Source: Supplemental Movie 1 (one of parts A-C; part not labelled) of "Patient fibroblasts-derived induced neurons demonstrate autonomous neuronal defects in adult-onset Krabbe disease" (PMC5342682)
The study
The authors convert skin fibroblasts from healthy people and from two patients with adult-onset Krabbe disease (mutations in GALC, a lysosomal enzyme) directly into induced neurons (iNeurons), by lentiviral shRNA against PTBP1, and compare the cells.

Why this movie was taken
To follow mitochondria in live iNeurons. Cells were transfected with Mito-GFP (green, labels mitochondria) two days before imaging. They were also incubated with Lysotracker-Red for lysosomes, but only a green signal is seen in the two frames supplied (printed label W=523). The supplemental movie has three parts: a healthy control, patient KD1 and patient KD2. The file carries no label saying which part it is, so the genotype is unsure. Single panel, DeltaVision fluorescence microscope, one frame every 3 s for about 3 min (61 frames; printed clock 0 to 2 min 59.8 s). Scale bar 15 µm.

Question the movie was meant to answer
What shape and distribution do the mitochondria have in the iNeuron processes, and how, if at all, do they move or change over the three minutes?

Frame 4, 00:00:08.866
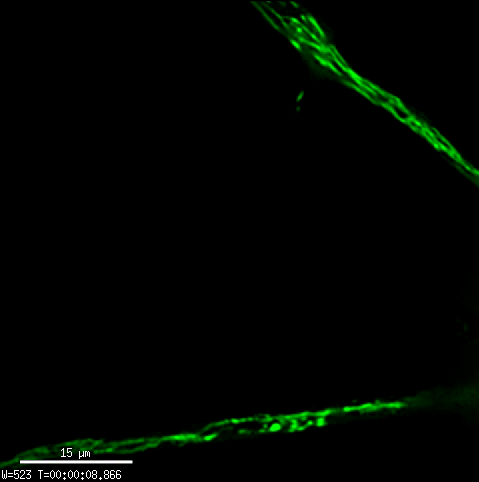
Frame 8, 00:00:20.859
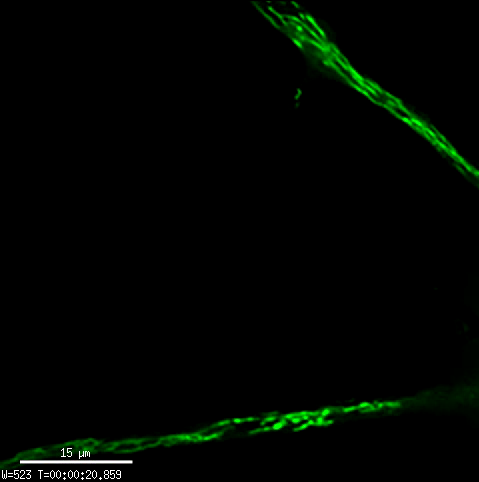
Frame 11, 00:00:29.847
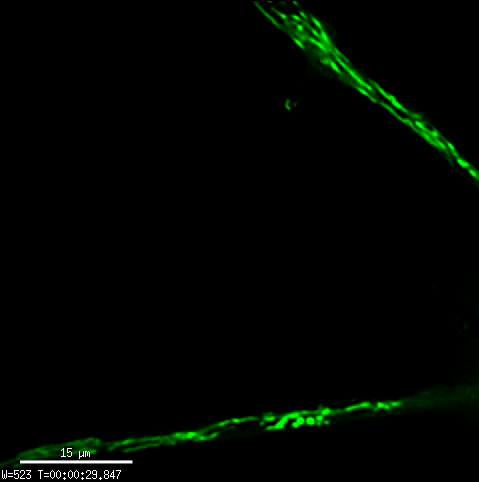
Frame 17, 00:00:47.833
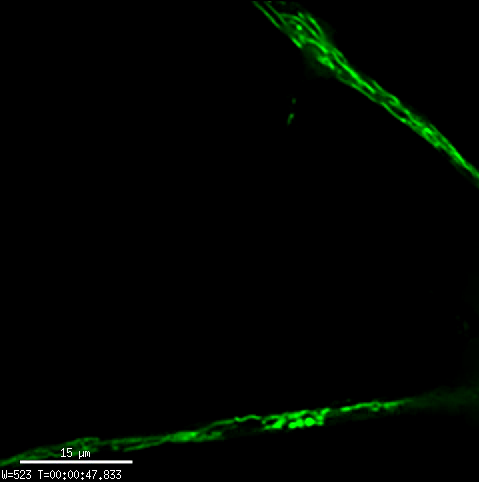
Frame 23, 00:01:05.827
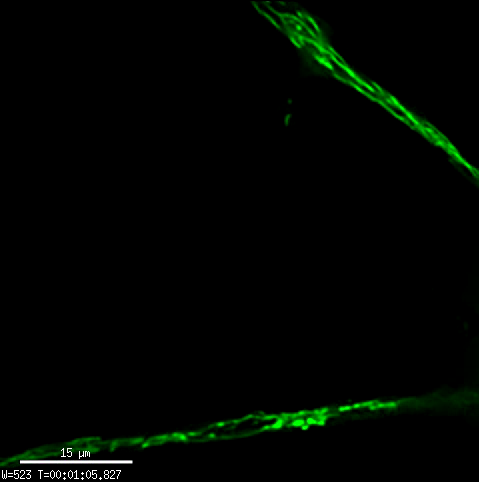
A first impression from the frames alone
The isolated mitochondrion pivots, hooks and straightens within a small territory. Seen: the rod lies oblique, curls (frame 11), swings outward (frame 14), hooks on the spot's other side (frames 31-33), lies flat (frames 35 and 43), stands upright (frames 45-47) and hooks again (frame 49). It stays within about 3 µm of the spot. Known: motor transport normally gives directed runs along a track. Inference: a flexible organelle on a slack tether, motors pulling on disordered filaments in an unlabelled cytoplasmic patch, or a restrained fragment driven by thermal motion or flow. Its repeated bending makes a rigid contaminant or rod-shaped bacterium less likely.

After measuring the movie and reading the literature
A lone mitochondrion slides, pauses and bends
One short mitochondrion beside the main branch of a Krabbe patient's induced neuron slid, turned and bent within a patch about 5 µm across for three minutes, with long holds between jumps that show it was not floating freely, though what held or moved it was not tested.

What moves the rod is untested: there is no membrane, filament or drug control, and one of my own tests came out against active motion. What is seen is solid but is one object, in one of three Mito-GFP movies opened.

A bright rod, 1.1-1.7 µm end to end, lies off the upper process from frame 4 to the end. Every pose listed by the first reader is in the pixels: hooked, flat, upright, curled. It stays in a region of about 3 x 5 µm.

Its holds are the clearest feature. In 33 of 57 three-second steps it moves less than 0.25 µm. Matched simulations of homogeneous confined diffusion gave 9 on average and never more than 20 of 57. A free rod this size in water would move about 2.7 µm per step (calculated). So something holds it intermittently. Between holds it jumps; the three clean jumps over 1 µm reach 0.48 µm/s, while four others, including the fastest, touch frames where rod and spot merge.

This does not prove motors. Without the merged frames the step tails fit confined diffusion, and two of nine consecutive large steps reverse. Large steps lie along the rod's axis after the step but only weakly along the axis before it, and passive sliding could do the same. Passive motion with sticking remains a real rival.

A tether to the spot is unlikely in its simple form: the spot drifts about 2.2 µm and its distance from the rod varies. Some of the shape change is probably tilt or defocus, since the rod dims to a third at frames 50-61 while the spot does not.

Its origin is probably ordinary. A blurred blob sits on the process margin one frame earlier, 2.4 µm away, with faint signal there in frames 1-3. I infer a thin protrusion hidden by the clipped background. In the control a mitochondrion crosses a dim web between branches. Neither rod nor spot carries Lysotracker, in 58 of 58 and 57 of 57 frames.

Fig 6A shows the same field, so this is KD2. The paper reports fragmentation and slower movement, not this body. One object supports no claim about Krabbe disease. Bending and confined motion of mitochondria through microtubules and actin are known (PMC10008531), and Myo19 brings mitochondria to filopodia (PMC5599611). I call it a new case of a known kind, of low interest. Membrane and microtubule labels with nocodazole and latrunculin would decide the mechanism.

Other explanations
1. Passive motion in cytoplasm with intermittent sticking or caging, no motor: about 20%. For: kurtosis within the confined null after cleaning, reversals, MSD rising to 8.7 µm² at 48 s then falling. Against: only the homogeneous, non-sticking form is rejected, by the pauses. Not excluded.
2. Tether to the spot: about 8%. For: the rod stays within about 4 µm. Against: the spot drifts, the distance varies freely, no link seen. A tether to something unseen is possible.
3. Extracellular or sealed-off fragment, migrasome-like body or bacterium: about 8%. For: no visible bridge after frame 3. Against: Mito-GFP signal, bending, apparent origin; red is 0 under the rod in 58 of 58 frames and under the spot in 57 of 57 (lysosomes on the process seen in every frame), which argues against a lysosome but not against a fragment.
4. Free body moved by heat or flow: about 3%. Calculated rms step in water 2.7 µm per 3 s against a median of 0.19 µm.
5. Artefact: below 1%; continuous frame differences, small drift.

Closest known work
Nearest opened: PMC10008531. Xenopus melanocyte mitochondria take rod, smile and snake shapes; shape and mobility fluctuate over seconds to minutes, reduced by nocodazole and raised by latrunculin; most move modestly, with a few processive runs. Same: bending plus confined motion. Left as new: only the setting, one lone mitochondrion beside a process of a human KD2 iNeuron.
PMC5599611 (opened): ROS drives Myo19, a mitochondrial motor, to filopodia tips in U2OS cells. Same: possible site. Differs: stress, marker, time scale; no actin label here.
PMC9065997 (opened): Myo19 about 0.26 µm/s in filopodia; Myo19-bearing mitochondrial fraction about 0.056 µm/s on demembraned cells. Our clean jumps (0.35-0.48 µm/s, frame averages) are faster, which hints at another mover but does not prove it.
PMC9023195 (migrasome review, abstract only); PMC10426153 and PMC9255775 (Krabbe neurons, abstracts only): not this motion.

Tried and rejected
Heavy-tailed steps as evidence of active motion: withdrawn after merged frames were removed. Homogeneous confined diffusion: rejected by the pauses. Spot as a lysosome: no red under it in 57 of 57 frames. Spot as a fixed pivot: it drifts. Splice or drift: rejected. Permanent visible bridge: only faint broken signal in frames 1-3. Scale-bar code failed in checks and was repeated in a check. A check used a wrong folder name; repeated in a check. The isolated-object search found the main-movie rod (positive control) but no equivalent in control or KD1. An id in the first draft of this report ("PMC9022195-type") was an error and is withdrawn.

